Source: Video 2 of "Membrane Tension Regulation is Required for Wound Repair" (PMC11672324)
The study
The authors use a two-photon laser to make a small, local wound in the plasma membrane of cultured primary human umbilical vein endothelial cells (HUVEC), film the cells' response, and test what exocytosis, endocytosis and membrane tension do in it.

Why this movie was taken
It is part of the basic description of wounded cells without drug treatment. The cell expresses Dynamin-2-EGFP (green), a protein of late-stage clathrin-mediated endocytosis that acts in vesicle fission; it also takes part in some clathrin-independent pathways. FM4-64 (magenta) in the buffer is a membrane-impermeable dye: it weakly labels the outer membrane and becomes brighter where it enters an injured cell and binds internal lipids. Single panel, confocal. The red triangle marks the wound site and the small circle seen before wounding outlines the laser target; white arrows are the authors' annotations. Wounding is at t = 0; frames are 1.56 s apart, from -00:02 to 02:32 min on the printed clock. Scale bar 10 µm.

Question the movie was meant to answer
Does the distribution of Dynamin-2 change after a membrane wound, and if so when and where relative to the wound and the dye signal?

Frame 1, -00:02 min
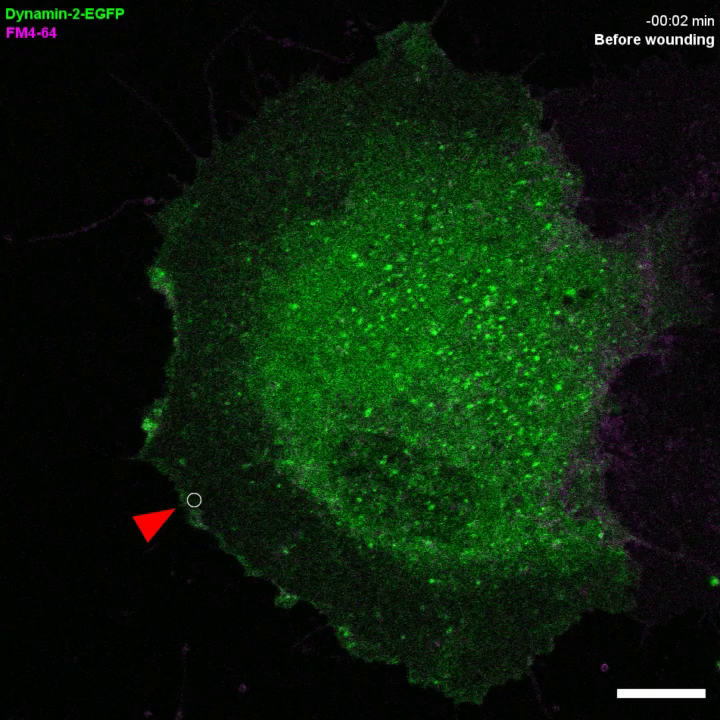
This is a single, well-spread endothelial cell with its plasma membrane still intact. Endothelial cells line vessels and bear shear and stretch, so they must reseal membrane tears quickly, before inflowing calcium and lost cytosol kill them. Dynamin-2 is a GTPase that cycles between a cytosolic pool and the membrane, where it assembles around the necks of budding pits and cuts vesicles free.

Both pools are visible here. Diffuse Dynamin-2-EGFP fills the thick cell body, dims in the thin peripheral lamella, which holds less cytosol in the optical section, and is lower in an oval area that is probably the nucleus. Discrete puncta, densest in the central region, are probably endocytic sites, though one frame cannot separate these from internal Dynamin-2 structures. Dynamin-2 is also enriched in small patches along the free edge, consistent with its known association with actin-rich ruffles.

FM4-64 only faintly marks the cell surface, the contacts with non-expressing neighbours and thin extracellular fibres or cell processes, with no bright internal pool, so the barrier is holding. The laser will hit the lamella just inside the free edge, where few puncta sit. Dye entry will report the breach, and any new Dynamin-2 clustering should stand out against this quiet background.

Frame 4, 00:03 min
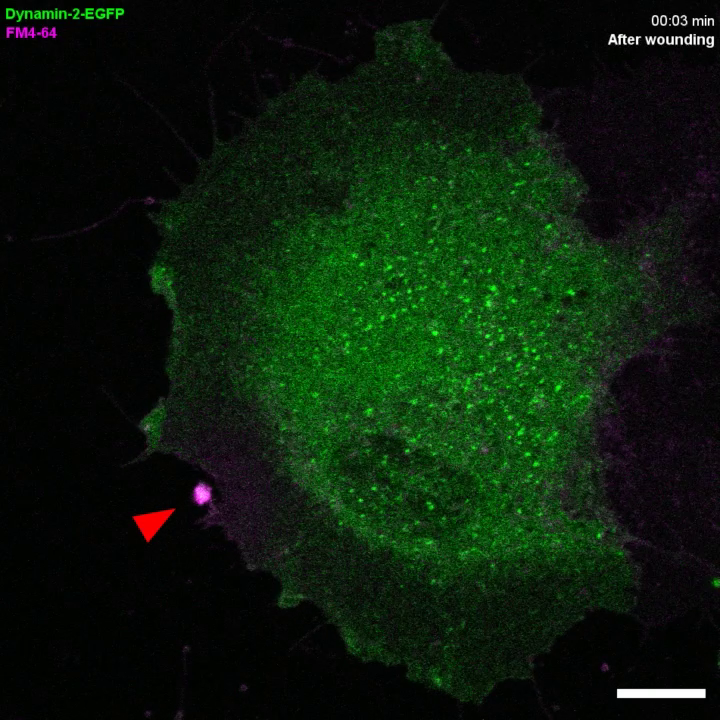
The laser has breached the lamella, and FM4-64 entry reports it within the first frame after wounding. At 00:01 the dye outlines a ring around a dark centre, probably torn membrane and exposed internal lipid bordering the hole. By 00:03 this has become one compact, intense spot about 2 µm wide, just beyond the retreating edge. That could be lipid gathering into a plug, but dye binding to lipid debris would look similar, so it does not prove resealing. Weaker dye spreads through the adjacent lamella, marking internal membranes near the breach.

The free edge has pulled back, by up to about 7 µm right beside the hole, perhaps because cortical tension acts on locally damaged actin. Diffuse Dynamin-2 falls by about a third within 9 µm, fitting cytosol loss or local thinning, with bleaching possible.

Dynamin-2 puncta are lost at the same time. Almost all those within 9 µm of the breach have gone, about half of those 9 to 15 µm away, and a smaller share farther off. A fall graded with distance suggests an injury signal, probably calcium, acting on endocytic sites, although a focus change could add to it. The first Dynamin-2 response therefore comes with dye entry, and it is a loss rather than recruitment to the wound.

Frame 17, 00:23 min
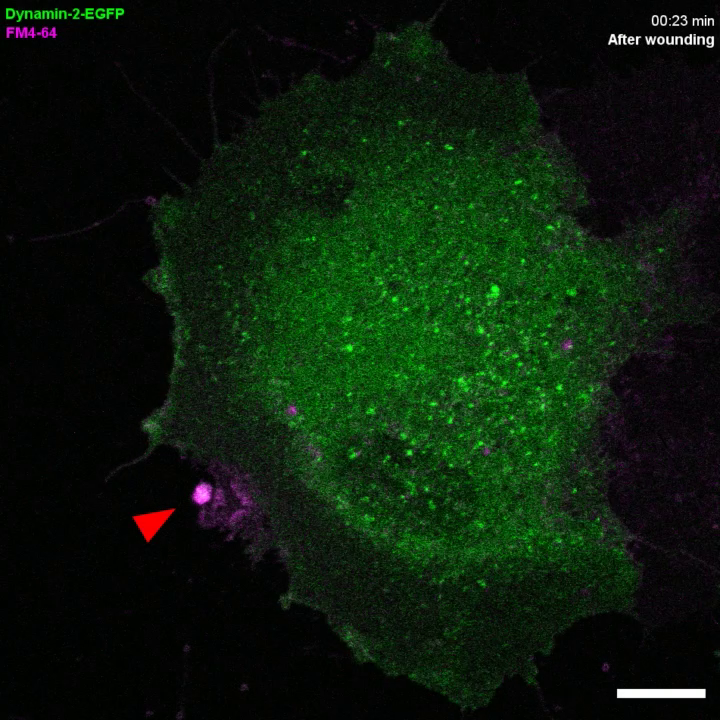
The breach is staying local for dye, while Dynamin-2 puncta pass through a cell-wide low and begin to return. Beside the persistent wound spot, the diffuse FM4-64 haze has become a patchy, branching network within several micrometres of the hole, probably ER and other internal membranes, some perhaps swollen or fragmented. Its signal has more than doubled since 00:03, so dye is still reaching it and resealing is not established.

Puncta are scarcest from about 00:06 to 00:17, at roughly a quarter of their pre-wound density 9 to 15 µm from the breach and about two-thirds of it farther away; recovery is then ahead in the distant cell body. In myoblasts, focal injury also suppresses endocytosis transiently (PMC10667805), so calcium may be stalling or dismantling endocytic sites here, though focus could contribute. Against this loss, a few larger clusters flare: two in mid-cell are bright by about 00:15 and fade by 00:23.

Isolated FM4-64 spots appeared 14 to 45 µm from the wound between about 00:03 and 00:12. They precede the recovery of Dynamin-2 puncta, so they may be endosomes opened to the buffer by calcium-triggered exocytosis, which HUVEC early endosomes undergo after wounding (PMC10161044), rather than new uptake. No Dynamin-2 cluster has formed at the wound.

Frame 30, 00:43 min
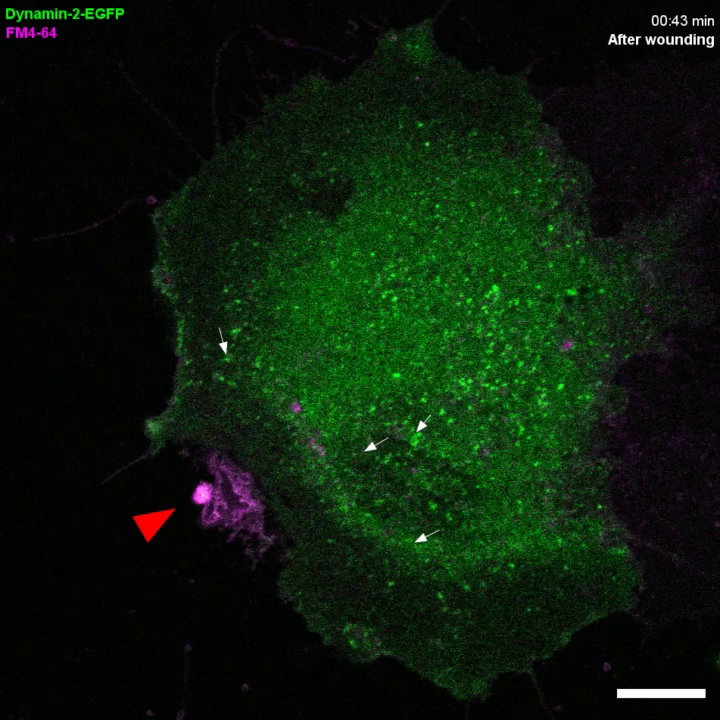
The cell is restoring its Dynamin-2 puncta and drawing its cytoplasm away from the damaged zone. Puncta 9 to 15 µm from the breach double between 00:23 and 00:43, almost back to their pre-wound density, and most of the loss farther away is also made good. From 00:31 the authors' arrows mark sites about 15 to 25 µm from the breach, outside the dye-filled zone. The site beside the dim oval region fades by about 00:40 and the lower one by 00:43, while the cluster deeper in the cell body persists and several puncta have appeared in the lamella flanking the wound. Dynamin-2 typically peaks for seconds around vesicle scission, so the brief sites are probably endocytic, and the lasting one may be a cluster of pits or a stalled site. Calcium-triggered exocytosis could drive this by adding membrane and lowering tension, but neither is measured here.

The FM4-64 network brightens further, yet its rise has slowed since about 00:37, so dye entry may be shutting off. A dark, Dynamin-2-poor gap of about 1 µm is opening along part of the network's inner border, while diffuse Dynamin-2 just beyond it holds steady. This suggests a barrier that retains cytosol behind the network, though very thin lamella would look similar. No distinct Dynamin-2 cluster forms at the wound.

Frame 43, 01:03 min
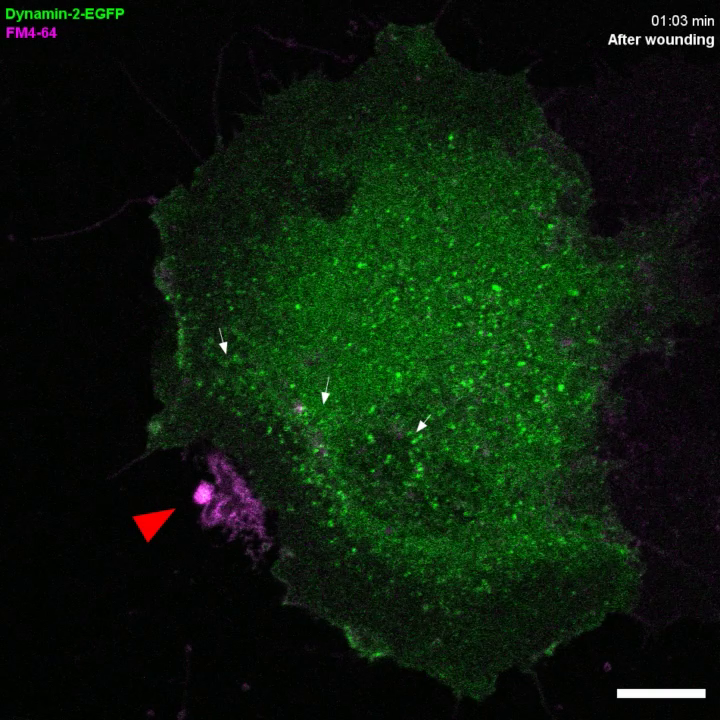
The cell is now concentrating Dynamin-2 on the side of its body that faces the wound, just after dye accumulation has ended. The FM4-64 network has held level since about 00:48 without further spread. In HUVEC wounding assays such a plateau is read as successful repair (PMC10161044), so the cell has probably resealed, although saturated binding sites could also give it.

From about 00:50 puncta 9 to 15 µm from the breach exceed their pre-wound density, and by 01:03 they are about half as dense again, forming a loose arc where the thick cell body meets the lamella, outside the dye-filled zone. The deeper cluster spreads into a short row of puncta, while the lower marked site is no longer marked by 01:00. Enrichment made of many small sites suggests that endocytosis has risen regionally, probably through calcium or a tension change after membrane addition. A local change in height or focus could contribute.

The gap between cytoplasm and dye network widened to nearly 3 µm on its lower side by about 00:51, and the lamella is now refilling it with a thin, Dynamin-2-poor sheet, probably by actin-driven protrusion. Dynamin-2 still does not coat the wound, which weakens a direct plugging role.

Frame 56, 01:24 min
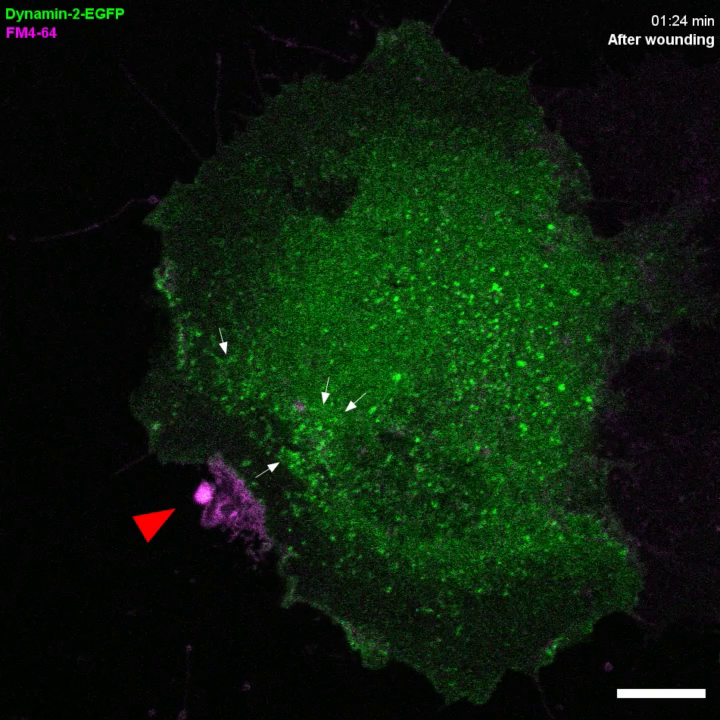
The cell is building its Dynamin-2 response into a dense patch that extends toward the wound. The loose arc thickens from about 01:10, and by 01:18 the patch has reached two newly marked sites, the nearer about 9 to 10 µm from the breach and a few micrometres outside the dye-filled zone. Puncta 9 to 15 µm from the breach are now about twice as dense as before wounding, while beyond about 22 µm they stay near their pre-wound density. The deeper row thins and is no longer marked by 01:21. Assembly has therefore risen locally without visibly emptying the distant cell, which fits new sites forming from the cytosolic pool better than vesicles migrating in. Locally increased endocytosis could be retrieving membrane added by exocytosis, but uptake is not seen directly.

The cytoplasm has closed the gap and meets the dye network again by about 01:10, and the lamella beside the wound has advanced by 2 to 3 µm, probably by actin-driven protrusion. The damaged margin is thus being rebuilt rather than simply retracting.

FM4-64 in the network has not risen for more than half a minute, so this build-up follows the end of dye accumulation. Dynamin-2 still leaves the breach itself uncoated.

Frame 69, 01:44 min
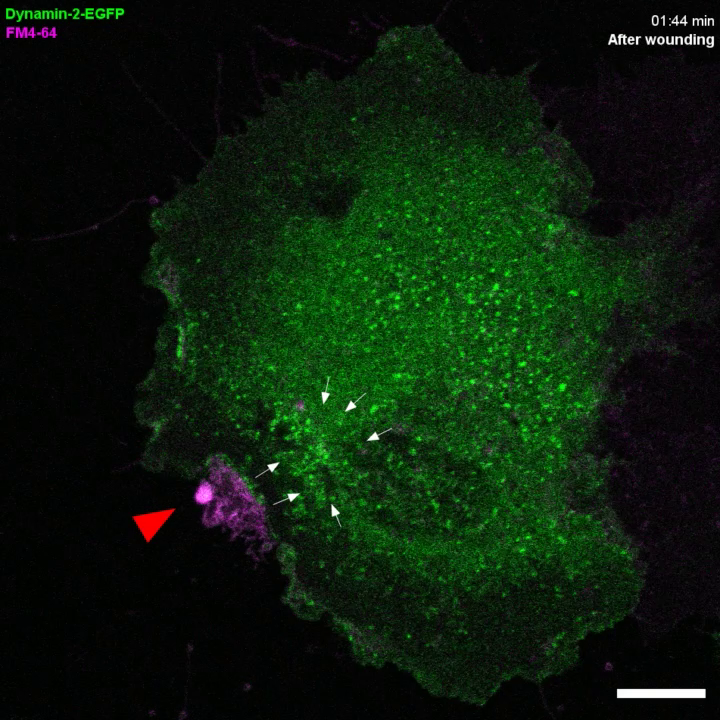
The cell is consolidating its Dynamin-2 patch and starting to line the inner border of the damaged zone. The patch extends along the wound-facing side of the dim oval region, probably the nucleus, and the authors' arrows close around it by 01:35, while the outlying site in the lamella loses its mark. It spans roughly 10 µm and after 01:35 persists more than it grows. Its puncta keep rearranging, which fits many short-lived endocytic sites in a sustained region, perhaps where tension has dropped or added membrane is being retrieved. Its place beside the probable nucleus also allows for Dynamin-2 on Golgi or recycling endosomes.

From about 01:30 a thin, beaded line of Dynamin-2 appears where the cytoplasm meets the FM4-64 network, about 40% brighter by 01:44 than at 01:24, and puncta within 9 µm of the breach pass their pre-wound density. Dye signal there rises much less, so bleed-through is an unlikely cause. The response is therefore reaching the wound margin, though still not the dye-bright spot.

The lamella beside the wound advances by another 1 to 2 µm, slowing by the end as its edge becomes scalloped and ruffled, which suggests continued actin remodelling. The FM4-64 network is essentially unchanged.

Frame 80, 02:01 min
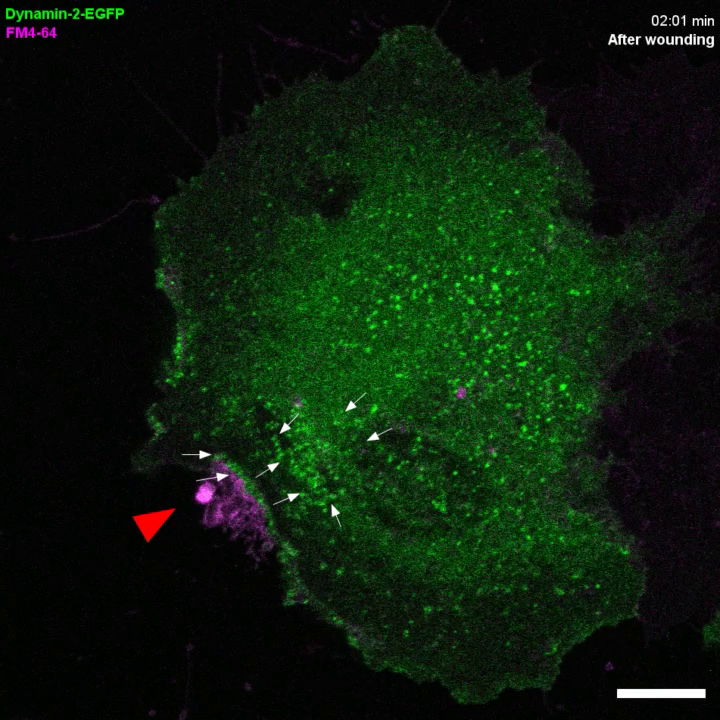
The cell is turning the beaded line at its wound border into a nearly continuous Dynamin-2 rim. The rim separates the FM4-64 network from the cytoplasm, about 4 to 8 µm from the wound spot; it has brightened by about a third since 01:44 to roughly twice the level there before wounding, and the authors mark it from 01:57. It continues into the Dynamin-2-lined free edge below, while the dye-filled zone holds little Dynamin-2. The cell may therefore be walling off damaged lamella behind a new actin-rich margin, with Dynamin-2 aiding membrane remodelling or fission there, but a folded or thicker edge could look similar.

The denser patch persists, slightly narrower, as its puncta turn over. The flanking lamella stops advancing at about 01:50, then withdraws by up to about 1 µm in places as its edge smooths. An FM4-64 spot brightens from about 01:47, some 30 µm away, perhaps a dye-loaded endosome, while the wound network stays stable.

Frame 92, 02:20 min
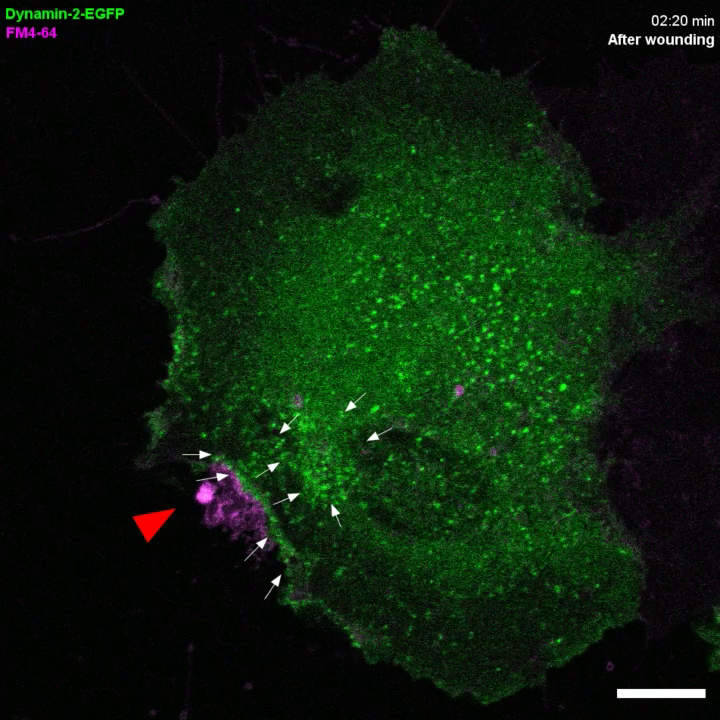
The cell is strengthening its Dynamin-2 rim along the damaged zone while keeping the patch deeper in the cytoplasm. The rim brightens by about another third between 02:01 and 02:20, and puncta within 9 µm of the breach become denser, although the two domains remain distinct. The authors extend their marks down the rim at 02:03 and 02:09, so the annotated border now runs about 15 µm, past the dye network and into the ordinary free edge. Part of this lower line already carried Dynamin-2, so the new marks combine continuing recruitment with an existing edge. This continuity supports a new cell margin that excludes the damaged lamella. HUVEC rebuild F-actin around a wound after resealing, though not as a ring (PMC10161044), so cortical actin may support this margin, but actin is not labelled here.

The patch beside the probable nucleus looks denser and finer-grained by 02:20, while its puncta turn over at a steady number. Sustained endocytosis would fit. Puncta elsewhere keep their number, so a focus shift is unlikely to be the whole cause.

FM4-64 stays confined outside the rim, and the network's far lower tip dims slightly. The isolated dye spots persist and barely move, consistent with endosomes but not showing that the patch has internalised membrane.

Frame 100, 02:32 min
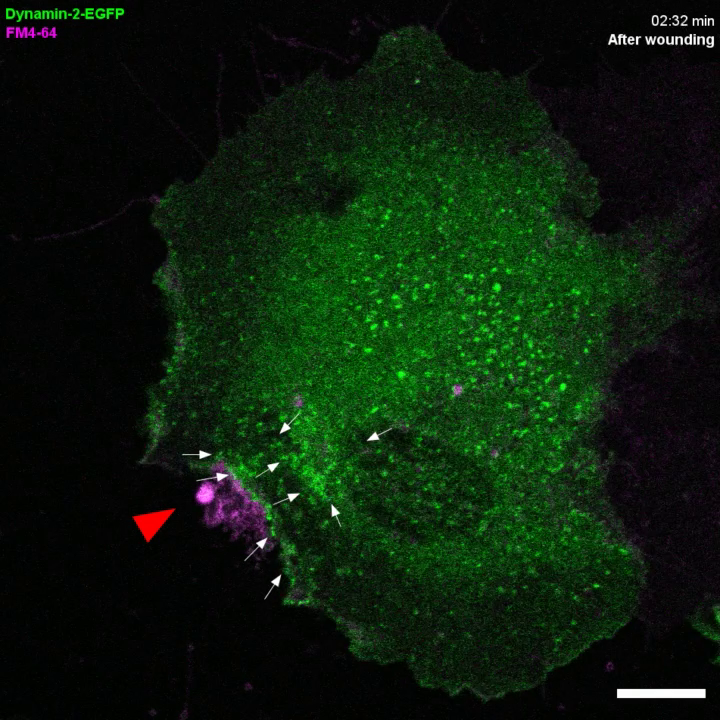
The cell is still adding Dynamin-2 on its wound-facing side at two and a half minutes. The patch beside the probable nucleus narrows into a denser, nearly confluent band, and the authors drop their mark on its far side by 02:21. The rim is now almost three times as bright as that border was before wounding. Puncta around its upper end brighten from about 02:26, partly filling the gap to the patch, while the lower rim looks more beaded. Ongoing assembly and scission at many crowded sites would fit. More than about 22 µm from the breach, puncta remain near their pre-wound density, so the enrichment is local and has not visibly drained the rest of the cell.

FM4-64 remains confined beyond the rim and the isolated dye spots stay put, so resealing or isolation of the damaged lamella is likely but not shown directly.

Overall, Dynamin-2 does redistribute, in two phases. Puncta are lost within seconds of dye entry, most completely near the wound, and recover over about 45 s. Enrichment above the starting level begins at about 00:50, after the dye signal has levelled off, and builds near, but not on, the wound. That timing suits later membrane retrieval or remodelling better than initial plugging, though uptake is never seen directly.

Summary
Endothelial cells must quickly seal membrane tears and then remodel the damaged surface. Dynamin-2 cycles between cytosol and membrane, where it typically cuts budding vesicles free. Before wounding, this cell held dispersed Dynamin-2 puncta and excluded FM4-64. Dye entered by 00:01, formed a compact spot by 00:03 and labelled a local internal network, probably ER and damaged membranes, which reached a plateau by about 00:48. The cell lost diffuse Dynamin-2 around the wound, and its edge pulled back by up to about 7 µm.

Dynamin-2 responded in two phases. Puncta first vanished within seconds, almost completely within 9 µm of the breach and partly across the cell, and recovered over about 45 s. From about 00:50, after the dye had levelled off, puncta on the wound-facing side exceeded their starting density and doubled it by 01:24, forming a dense patch that persisted to 02:32. A thin rim at the inner border of the dye-filled zone began at about 01:30 and brightened to the end. Calcium entry, exocytosis and a tension change could link injury to this response, but none was measured. In HUVEC assays a dye plateau is read as repair (PMC10161044), so the cell probably resealed or isolated the damage.

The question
The movie answers this clearly for distribution in this one cell, but only partly for function. Dynamin-2 first disperses with dye entry, then becomes enriched after the dye plateau. At 00:23 FM4-64 marks the wound, puncta are still scarce near it and no Dynamin-2 cluster surrounds it. At 01:24 a dense patch lies roughly 9 to 15 µm from the breach, outside the dye signal. At 02:01 and 02:32 the patch persists, and a rim lines the inner border of the dye-filled zone, 4 to 8 µm from the wound spot. Dynamin-2 enriches around the damage, not on the dye-bright spot, while puncta beyond about 22 µm end near their pre-wound density. Focus shifts, bleaching and the lack of an unwounded control limit certainty. Uptake and resealing are not shown directly.

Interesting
1. The cell seems to abandon the damaged lamella. Cytoplasm draws back from the dye network, leaving a gap of up to about 3 µm at about 00:51, then advances to meet it again by about 01:10. The Dynamin-2 rim later forms at that border and joins the free edge, leaving dye-filled membrane outside. This could be a new cortical margin that sheds or isolates the damage. Confidence is moderate, since a fold or thin lamella could look similar. Z-stacks with actin and membrane markers, followed for longer, would test it.

2. The lamella beside the wound advances until about 01:45 to 01:50, then partly withdraws. Local calcium or Rac signalling might drive protrusion from the wound flank. The movement is clear, but its cause is a guess. Calcium and Rac sensors, with Arp2/3 inhibition and undamaged-edge controls, would test it.

3. Isolated FM4-64 spots appear 14 to 45 µm from the wound by about 00:12, while Dynamin-2 puncta are at their lowest, and another appears from about 01:47 some 30 µm away. The early ones could be endosomes opened to the buffer by calcium-triggered exocytosis rather than new uptake. Confidence is low, because preloaded endosomes could drift into focus. Endosome markers, a pH-sensitive exocytosis reporter and dye washout, compared with mock-irradiated cells, would test it.

